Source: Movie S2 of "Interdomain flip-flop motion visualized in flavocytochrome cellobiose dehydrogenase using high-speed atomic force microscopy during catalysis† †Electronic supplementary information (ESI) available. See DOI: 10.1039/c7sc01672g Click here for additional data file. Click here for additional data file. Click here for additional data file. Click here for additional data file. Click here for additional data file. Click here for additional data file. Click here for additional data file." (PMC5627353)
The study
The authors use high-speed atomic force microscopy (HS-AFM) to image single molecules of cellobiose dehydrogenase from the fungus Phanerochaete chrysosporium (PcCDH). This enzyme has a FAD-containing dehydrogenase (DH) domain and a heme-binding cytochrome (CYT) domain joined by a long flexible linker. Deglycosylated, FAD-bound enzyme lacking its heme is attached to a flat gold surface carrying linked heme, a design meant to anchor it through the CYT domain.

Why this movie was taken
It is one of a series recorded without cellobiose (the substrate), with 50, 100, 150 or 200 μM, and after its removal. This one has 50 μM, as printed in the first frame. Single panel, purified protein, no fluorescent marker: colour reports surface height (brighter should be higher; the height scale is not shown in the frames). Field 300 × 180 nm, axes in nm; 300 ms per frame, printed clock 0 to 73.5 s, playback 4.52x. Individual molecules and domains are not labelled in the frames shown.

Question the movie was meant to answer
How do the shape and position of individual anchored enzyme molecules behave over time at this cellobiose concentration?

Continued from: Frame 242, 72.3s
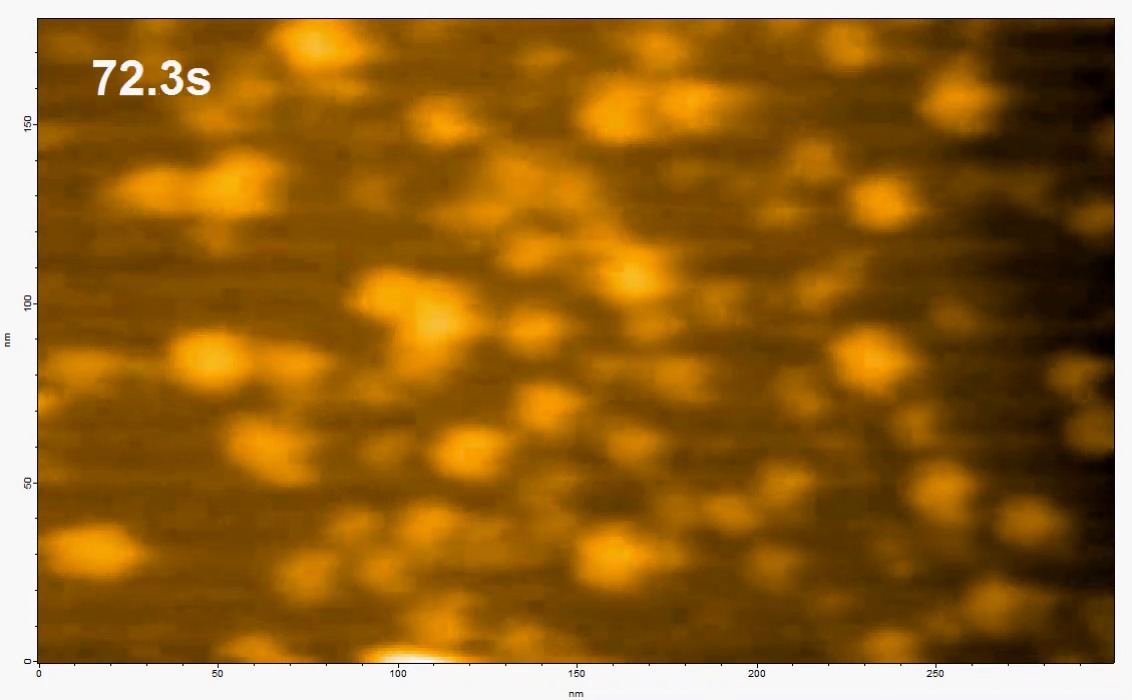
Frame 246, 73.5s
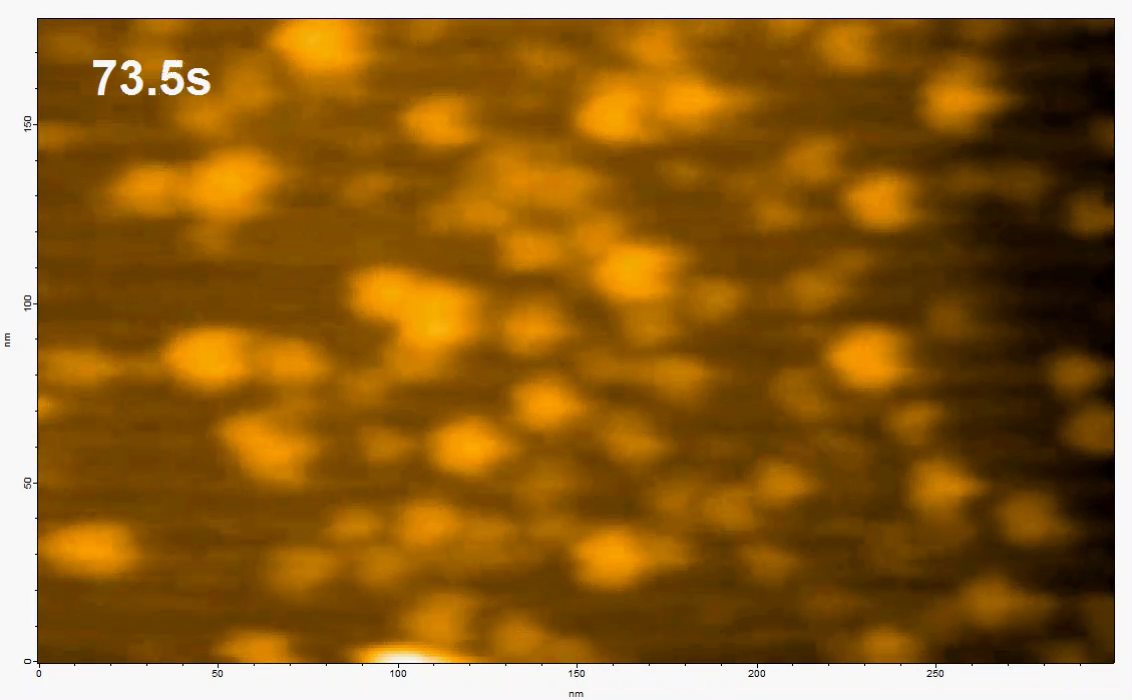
The enzymes end the recording much as they began, held on the gold, with no clear detachment, landing or lasting compact-to-extended switch in these last 1.2 s. They share only 1–2 nm of drift. The two-lobed object keeps both peaks about 15 nm apart, and the low, slanted molecule stays elongated. The low material just below the two-lobed object remains as a faint shoulder and patch, so its fading at 72.3 s was probably flicker or lost contrast, not a domain leaving. Other low mounds change in distinctness without a sequence, while the very tall feature stays cut off at the edge.

Across the movie at 50 μM, large movements were rare, irregular and mostly confined to low features. DH swinging on its linker remains plausible for a few, especially the molecule whose side lobe came and went. Catalysis may continue through faster or smaller motions, or not at all. Only the matched recordings without cellobiose, at higher doses and after its removal can show whether substrate changes mobility.

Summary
CDH's DH domain oxidises cellobiose, stores two electrons on FAD and passes them singly to heme in CYT. Here, heme on the gold is meant to hold CYT and leave DH mobile on its linker. At 50 μM, most enzymes kept their neighbours and their compact or two-lobed shapes from 0 to 73.5 s, with no clear detachment, landing or lasting compact-to-extended switch. Collective displacements at 13.5–14.1 and 70.2–71.4 s were scan shifts, and those at 51.6–52.2 s a back-and-forth scanner wobble, because neighbour spacings survived them. The late dimming was probably height rescaling around a very tall feature.

Individual changes were few. One enzyme gave a truncated, spiked image at 12 s and was whole again at 12.3 s; streaks at 20.1 and 37.8 s left neighbouring molecules unchanged. A low molecule with a companion about 15 nm away from the start drew it closer at 47.7–48 s, parted from it again and re-merged by about 64 s. A medium-height molecule near the sloping edge had brief patches beside it at 24.9, 29.7 and 34.2 s, a recurring side lobe at 54.9–62.1 s and a detached patch at 63.3–64.5 s, then was compact. DH swinging is plausible, but fragments, neighbours and tip effects remain possible.

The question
The movie answers partly. At 50 μM, enzyme positions are stable for over a minute: the arrangement at 0 s is still recognisable at 39.6, 61.2 and 73.5 s once scan shifts are discounted. Shapes are mostly stable too. The two-lobed object keeps peaks about 15 nm apart throughout, while reversible changes affect a few molecules, best seen at 47.7–64.5 s. These changes are irregular, and domains cannot be identified.

The paper's zero-substrate recording shows the same patch of molecules, including the two-lobed object, so that form did not need cellobiose. Measured the same way, peaks wander by about 1.0 nm over 3 s here, 0.8 nm without substrate, 1.4 nm at 200 μM and 0.5 nm after washout. Abrupt local height changes are no commoner at 50 μM (0.2 per frame) than without substrate (1.0), but reach about 2, 7 and 10 per frame at 100, 150 and 200 μM and fall to 0.1 after washout. So 50 μM gives no clear rise in mobility, while higher doses look livelier. The 100 μM and washout recordings show different patches, and images at 150 and 200 μM are streakier, so the dose trend is suggestive only. Whether these enzymes are turning over is not shown; in solution with a good electron acceptor, PcCDH has a kcat near 28 per second and a KM near 80 μM (PMC7789494), so a 300 ms frame could span several turnovers.

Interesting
1. Low features flicker throughout, while tall enzymes mostly keep their forms. Low molecules may lie with DH extended along the gold, or be incomplete or weakly held. The contrast is fairly clear, its cause uncertain, since tip noise affects weak features more. Compare isolated DH and CYT, linker-shortened enzyme and several tip forces.

2. One molecule near the sloping edge repeatedly shows a lobe 13–15 nm from its main peak (54.9–62.1 s), but also patches 19–24 nm away (24.9, 34.2, 55.8 and 63.3–64.5 s). In a modelled closed CDH the domain centres are only about 3.6 nm apart (PMC10278072), so 13–15 nm would need a well-stretched linker, and more than 20 nm is probably beyond one. A mobile fragment or small protein that docks beside the enzyme explains both; DH swinging explains only the nearer lobe. Confidence in DH swinging is low. Tag DH, image faster, and measure lobe distances and dwell times across many molecules, with and without cellobiose.

3. The enzyme disturbed at 12 s reappears within 300 ms and persists. A tether may have let a displaced domain or enzyme settle back. Confidence is low, because similar streaks at 20.1 and 37.8 s left molecules intact, so dragged material or a feedback error could look the same. Vary tip force, and compare heme-anchored with randomly adsorbed enzyme.

